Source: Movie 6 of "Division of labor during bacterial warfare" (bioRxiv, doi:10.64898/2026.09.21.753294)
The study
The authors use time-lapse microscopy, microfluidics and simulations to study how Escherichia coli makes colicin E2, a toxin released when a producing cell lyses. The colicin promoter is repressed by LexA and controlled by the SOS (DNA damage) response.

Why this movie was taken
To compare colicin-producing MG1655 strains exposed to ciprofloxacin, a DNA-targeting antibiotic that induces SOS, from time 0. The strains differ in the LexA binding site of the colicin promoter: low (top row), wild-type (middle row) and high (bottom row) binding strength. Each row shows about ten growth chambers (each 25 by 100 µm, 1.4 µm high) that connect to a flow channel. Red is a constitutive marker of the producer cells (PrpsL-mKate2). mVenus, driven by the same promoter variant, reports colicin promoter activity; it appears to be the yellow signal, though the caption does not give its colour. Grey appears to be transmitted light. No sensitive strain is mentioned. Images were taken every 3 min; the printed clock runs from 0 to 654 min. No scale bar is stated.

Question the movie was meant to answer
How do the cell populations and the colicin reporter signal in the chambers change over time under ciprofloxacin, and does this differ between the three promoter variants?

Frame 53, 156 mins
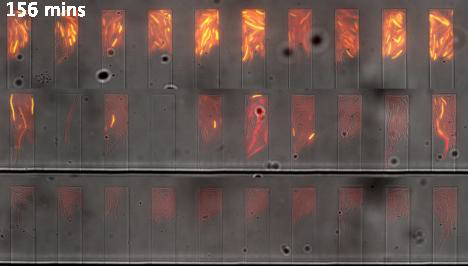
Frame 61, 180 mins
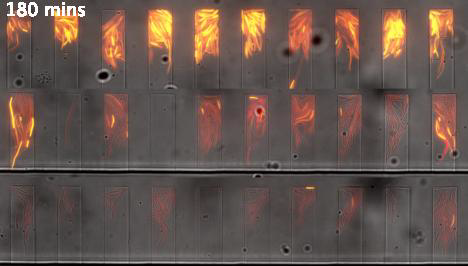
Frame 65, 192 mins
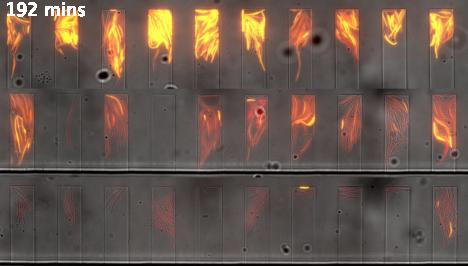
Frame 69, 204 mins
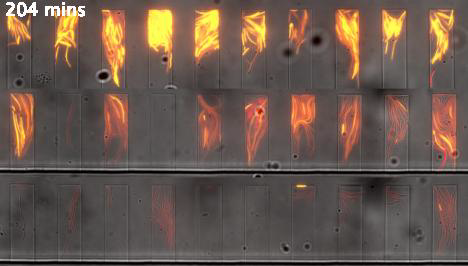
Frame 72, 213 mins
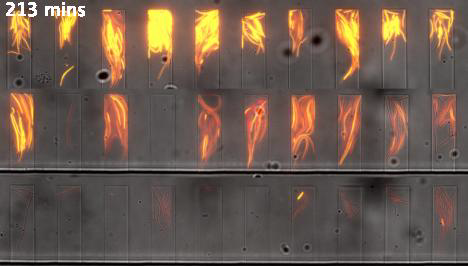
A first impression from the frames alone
The strain that fires least empties first. Frames: strong-binding colonies thin from about 165 min and have no clear cells left by 294 min. Only a few cells ever show bright mVenus. Both rows that fire massively outlast them. If colicin lysis were the main cause of loss, the tight promoter should protect. Inference: loss here is independent of visible colicin firing. Possible causes are washout of thin filaments that are not tightly packed, higher drug killing, or altered host SOS, for example if the strong sites are multicopy and titrate LexA (copy number is not given). The row is also dimmer in mKate2 from the first frame, so position, illumination or physiology may differ.

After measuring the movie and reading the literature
Colonies that barely fire colicin empty first
Under ciprofloxacin, all ten colonies whose toxin gene is most tightly shut off left their chambers early, five of them with no clear toxin firing; the paper already plots their early loss, and its pooled plot shows the leaky strain emptying about as early.

The tests that would settle cause (lane swap, lysis-gene deletion, viability dye, SOS reporter) cannot be run on this movie. What follows is what can be seen.

Ciprofloxacin should switch on the colicin gene, and a tighter repressor site should spare cells from colicin suicide. Yet the tight-promoter row leaves first. All ten high-binding chambers fall below 10% of starting stained area by 180-273 min (median 214); the ten low-binding chambers take 282-513 min (median 328), and three of eight WT chambers never get there. The observation is real. One detail is wrong: the high row is as bright as WT at the start.

Few of these cells fired. Bright objects occur in three of ten high chambers, dimmer firing in two more, and five show none clearly. The mean yellow index stays flat while it rises several-fold in both other rows. In drug-free Movie 5, the one high chamber shown stays populated to 966 min.

How they go is less certain. Filaments loosen, turn toward the mouth, and clumps vanish between frames. At sudden drops the colony's edge moved outward in 14 of 26 high events, against 32% of no-drop times; low (7 of 28) and WT (2 of 13) show no excess. That favours export by flow, but 12 of 26 drops lack it, an earlier outward-mass test did not separate the rows, and early drops are equally common in all rows. One chamber lost most of its colony and refilled, so lost area is not the same as death. In three chambers (4, 8, 10) a firing cell vanishes near a large drop, so a local effect of rare lysis is not excluded there.

Lack of firing does not itself cause loss: at 180 min five barely firing WT chambers held 1.09-1.37 of starting area, against a median of 0.75 in the high row. Strain or row differs before firing. High colonies were shorter from the start, and row and strain cannot be separated.

The paper states and plots that high and low go extinct faster than WT (Fig 6G). Pooled, high and low nearly coincide, so the large high-before-low gap belongs to this movie. The paper explains only the low strain; S9 covers competition without drug. Filament loss from devices under ciprofloxacin is known (PMC12759072). What remains is a caution: in this row, chamber extinction is not a simple readout of colicin lysis.

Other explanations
1. Row, flow or loading difference rather than strain (about 45%; compatible with the above). For: high colonies are shorter from the start (area .41-.50 vs .51-.67 low) and are shrinking by 120 min (.91 vs 1.06 WT). Against: pooled Fig 6G also has high before WT; replicate layout not given.
2. Rare lysing cells trigger or loosen the colony (about 15%). For: timing in 3 chambers (4, 8, 10). Against: chambers 1, 5, 6 empty with no firing seen, 3 and 9 with none clear.
3. Fired, swollen cells jam in place so firing strains last longer (about 15%). For: thick fired filaments persist in WT 8 and 9. Against: at 180 min five WT chambers with <9% firing still hold 1.09-1.37 of starting area vs median 0.75 in high (p=0.008); bloom inflates width; a bright high filament slides outward in Movie 5 and is gone by frame 88.
4. Higher drug killing, including altered SOS from strong LexA sites on a p15A plasmid (about 15%; Methods). No SOS measurement. Drug-free generation times are equal, 24-25 min.
5. Firing below display or between frames (about 5%): lysis follows activation within about 30 min, frames are 3 min, index flat. An 8-bit compressed movie cannot exclude very dim firing.
6. Bleaching or focus loss (<3%): cells vanish in transmitted light too.

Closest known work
Nearest: PMC12759072 (opened, passages): at 5 ng/mL ciprofloxacin, E. coli filamentation caused 'unacceptably-large' lineage loss from a mother machine; it also reports low-SOS and high-SOS death. Same: filaments lost from a device under ciprofloxacin, and death without high SOS. Different: no colicin, narrow channels.
PMC7372221 (opened, passages): ColE2 producers hit by DNase colicin mostly self-lyse; a plasmid-free control asks what happens without lysis. No LexA-site variants, no ciprofloxacin hit in the passages.
PMC4353708 (opened, passages): ColE2 operon timing under mitomycin C; no chamber loss.
PMC6682600 (opened, passages): pyocin lysis sensitizes Pseudomonas to ciprofloxacin, which predicts the opposite order.
PMC6274349 (not opened, abstract start): filament retention under flow.
Left as new: only that, in one movie, the strain that fires least empties before low, with 5/10 chambers showing no clear firing.

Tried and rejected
Outward red-mass test and image correlation at drops: did not separate rows. Early washout unique to the high row: rejected, similar counts. 'Dimmer from frame 1': rejected against WT. Retention by firing as sole reason: disfavoured by unfired WT chambers. Complete independence from firing in every high chamber: not kept, because of chambers 4, 8 and 10. First chamber finder merged chambers, replaced. Seven searches found no paper on LexA-site variants emptying without lysis.

